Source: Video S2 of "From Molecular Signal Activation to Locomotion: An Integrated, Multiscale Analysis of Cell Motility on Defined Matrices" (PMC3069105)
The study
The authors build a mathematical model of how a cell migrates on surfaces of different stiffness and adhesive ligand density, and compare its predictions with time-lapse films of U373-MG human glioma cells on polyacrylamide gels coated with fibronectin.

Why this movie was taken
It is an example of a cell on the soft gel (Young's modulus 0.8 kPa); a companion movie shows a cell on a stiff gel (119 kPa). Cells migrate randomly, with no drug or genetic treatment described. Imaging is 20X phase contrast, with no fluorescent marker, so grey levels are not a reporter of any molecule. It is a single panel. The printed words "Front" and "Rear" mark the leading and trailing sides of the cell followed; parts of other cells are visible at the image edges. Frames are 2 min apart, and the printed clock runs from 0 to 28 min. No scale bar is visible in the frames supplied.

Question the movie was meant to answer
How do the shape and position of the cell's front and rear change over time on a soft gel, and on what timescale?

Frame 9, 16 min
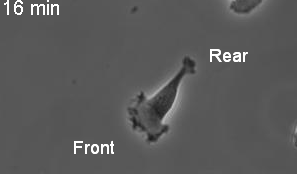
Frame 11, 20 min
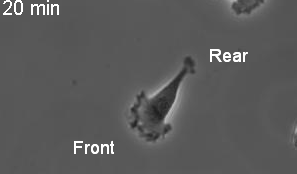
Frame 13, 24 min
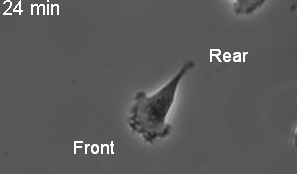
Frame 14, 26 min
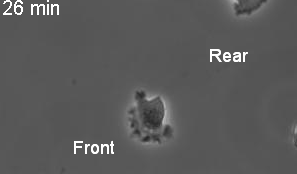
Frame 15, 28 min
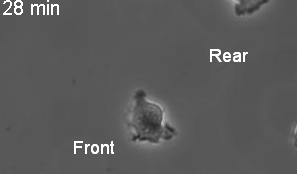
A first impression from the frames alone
Tail loss may reset polarity: one flank lobe takes on the look of a tail and the opposite side becomes the active front. Frames: a rounded lobe forms on one flank at 22 min, becomes compact by 24 min, and stays in nearly the same place through recoil. By 28 min it is a dense knob on a narrowed base, much like the lost tail cap. The rim next to it fades to a faint edge, while dense ruffles concentrate on the other half of the front and the opposite flank lobe splits into two extending prongs. The long axis of activity at 28 min therefore runs across the old front-rear axis. Inference: when the old tail lets go, the strongest remaining side attachment may become the next rear, so release would also be a turning decision. That could help make migration random without an outside cue. Only one frame shows the full pattern, so it could be a passing ruffle arrangement.

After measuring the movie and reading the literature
Ruffles shift to one side after tail release
In the one cell filmed on a soft gel, ruffles on one side of the front vanish as the tail lets go while a long-standing knob and the opposite flank stay active, but the film stops before anyone could see whether the cell turned or grew a new tail there.

The claim needs a new tail or a turn, and neither is on film. There is one cell, one release, and two frames after it. Nothing here measures adhesion or contraction. So the reset of polarity is untested, and what follows is description.

Between 24 and 26 min the tail lets go and the cell recoils. The ruffles on the western side of its front then vanish: a fixed box gives 1147-3181 before release, and 211 then 27 after, at every threshold. A knob stays on the north-western flank and reaches its largest area, 90 px against 27-67 before. The opposite flank splits into two prongs and moves outward slightly. The reader saw these things correctly.

Three details narrow the story. The knob is old: a dark corner is there in all 15 frames, already round at 10-12 min, when it was simply the edge of the active fan; its cap-over-neck shape is measured at 22 min. The lower rim does not become more active at release: it goes from 2603 to 1578 and 1722, so the one-sided look comes from loss in the west. And the lower rim had already strengthened by 16 min, so the imbalance was partly in place beforehand. The recoil follows the old axis (228-235 degrees against 233).

Other measurements favour a change of direction. The western loss is abrupt, coincides with release and lasts both frames. The last body step points 25-35 degrees off the old axis, though not towards the extending flank. The early-film reshuffling of ruffles (correlations 0.12 and 0.07) shows that patterns can change within two minutes, but the west had never emptied.

The stiff-gel movie has one release. There a front patch goes faint and seems to refill, but the number depends on the sector used (11 of 25 centres). Its front stays broad and no knob-like tail appears: 0 of 1.

The paper shows this cell in Fig. 3D with its direction arrow unchanged and in Fig. 3G for edge length; the passages read do not discuss the lobes. The nearest known work, PMC4749554, reports lateral protrusion at about 90 degrees to the previous tail retraction as a source of turning. Only the idea that a pre-existing lobe predicts the next tail would be new.

My judgement (inference): recoil plus a regional ruffle lapse, 62%; a true sideways reorientation, 20%; the knob as next tail, 7%. The authors' three-hour recordings, if still available, would settle it.

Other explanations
(a) Start of a true sideways reorientation after release, without the knob necessarily being the tail: about 20%. For: west loss coincides with release; NW and SE activity across the old axis; last body step off axis; known cycle in PMC4749554. Against: SE protrusion seen in 1 interval; lower rim, not SE alone, stays active; body does not head for the SE lobe. Untested: no later frames.

(b) The knob becomes the next tail and sets the turn (reader's claim): about 7%. For: compact, stationary, enlarged, cap over neck, quiet rim beside it. Against: similar look before release while part of the active front; short base; 0 tails seen. Dense phase is not adhesion.

(c) West side replaced by a flat, phase-faint lamellipodium, so fading is not a silenced edge: about 8%. For: faint edge remains, S1 faint patch visible. Against: west box intensity SD falls to 11.5, the lowest of 15 frames. Phase contrast cannot separate these.

(d) Drift, focus or splicing: about 3%; drift below 1 px, background stable.

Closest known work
Nearest, opened: PMC4749554, Shafqat-Abbasi et al. 2016. 'Discontinuous' mesenchymal cells cycle through lateral protrusion, polarization and tail retraction; lateral protrusions typically develop at about 90 degrees to the preceding tail retraction and partly explain frequent direction changes. Same: tail loss, then activity across the old axis, no external cue. Differs: H1299 and other carcinoma lines on coated glass, not U373 on a soft gel. Left as new: only that a flank lobe present before release predicts the next tail, which I did not find in the parts read and which is untested here.

Also opened: PMC5436877, competing lamellipodia model for polarity patterns in melanoma, no release trigger; PMC7380942, GTPase waves reach the rear, trigger retraction and the pattern returns to its initial state; PMC10881163, abrupt narrow-tail retraction in fibroblasts, no side-lobe rule in passages read; PMC5705165, model of continuous keratocyte turning through asymmetric rear myosin.

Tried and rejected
Whole-cell dark mask for the long axis: dropped the knob and thin lamella after release. A check frame differences: integer wrap. Speck registration: unreliable in x. Ruffle-weighted angle: depends on centre, so replaced by fixed boxes and a 42-centre scan. My earlier statement that ruffling 'left the west' before release is withdrawn: its share fell because the lower rim grew, and the west collapse itself falls in the release interval. The S1 refill (2349, 238, 1543 at one centre) is kept only as weak support: 11 of 25 centres meet the strict test. Not runnable: next-tail, turn angle, adhesion and myosin tests. Ten searches returned no flank-lobe-predicts-tail paper; that is not proof of absence.

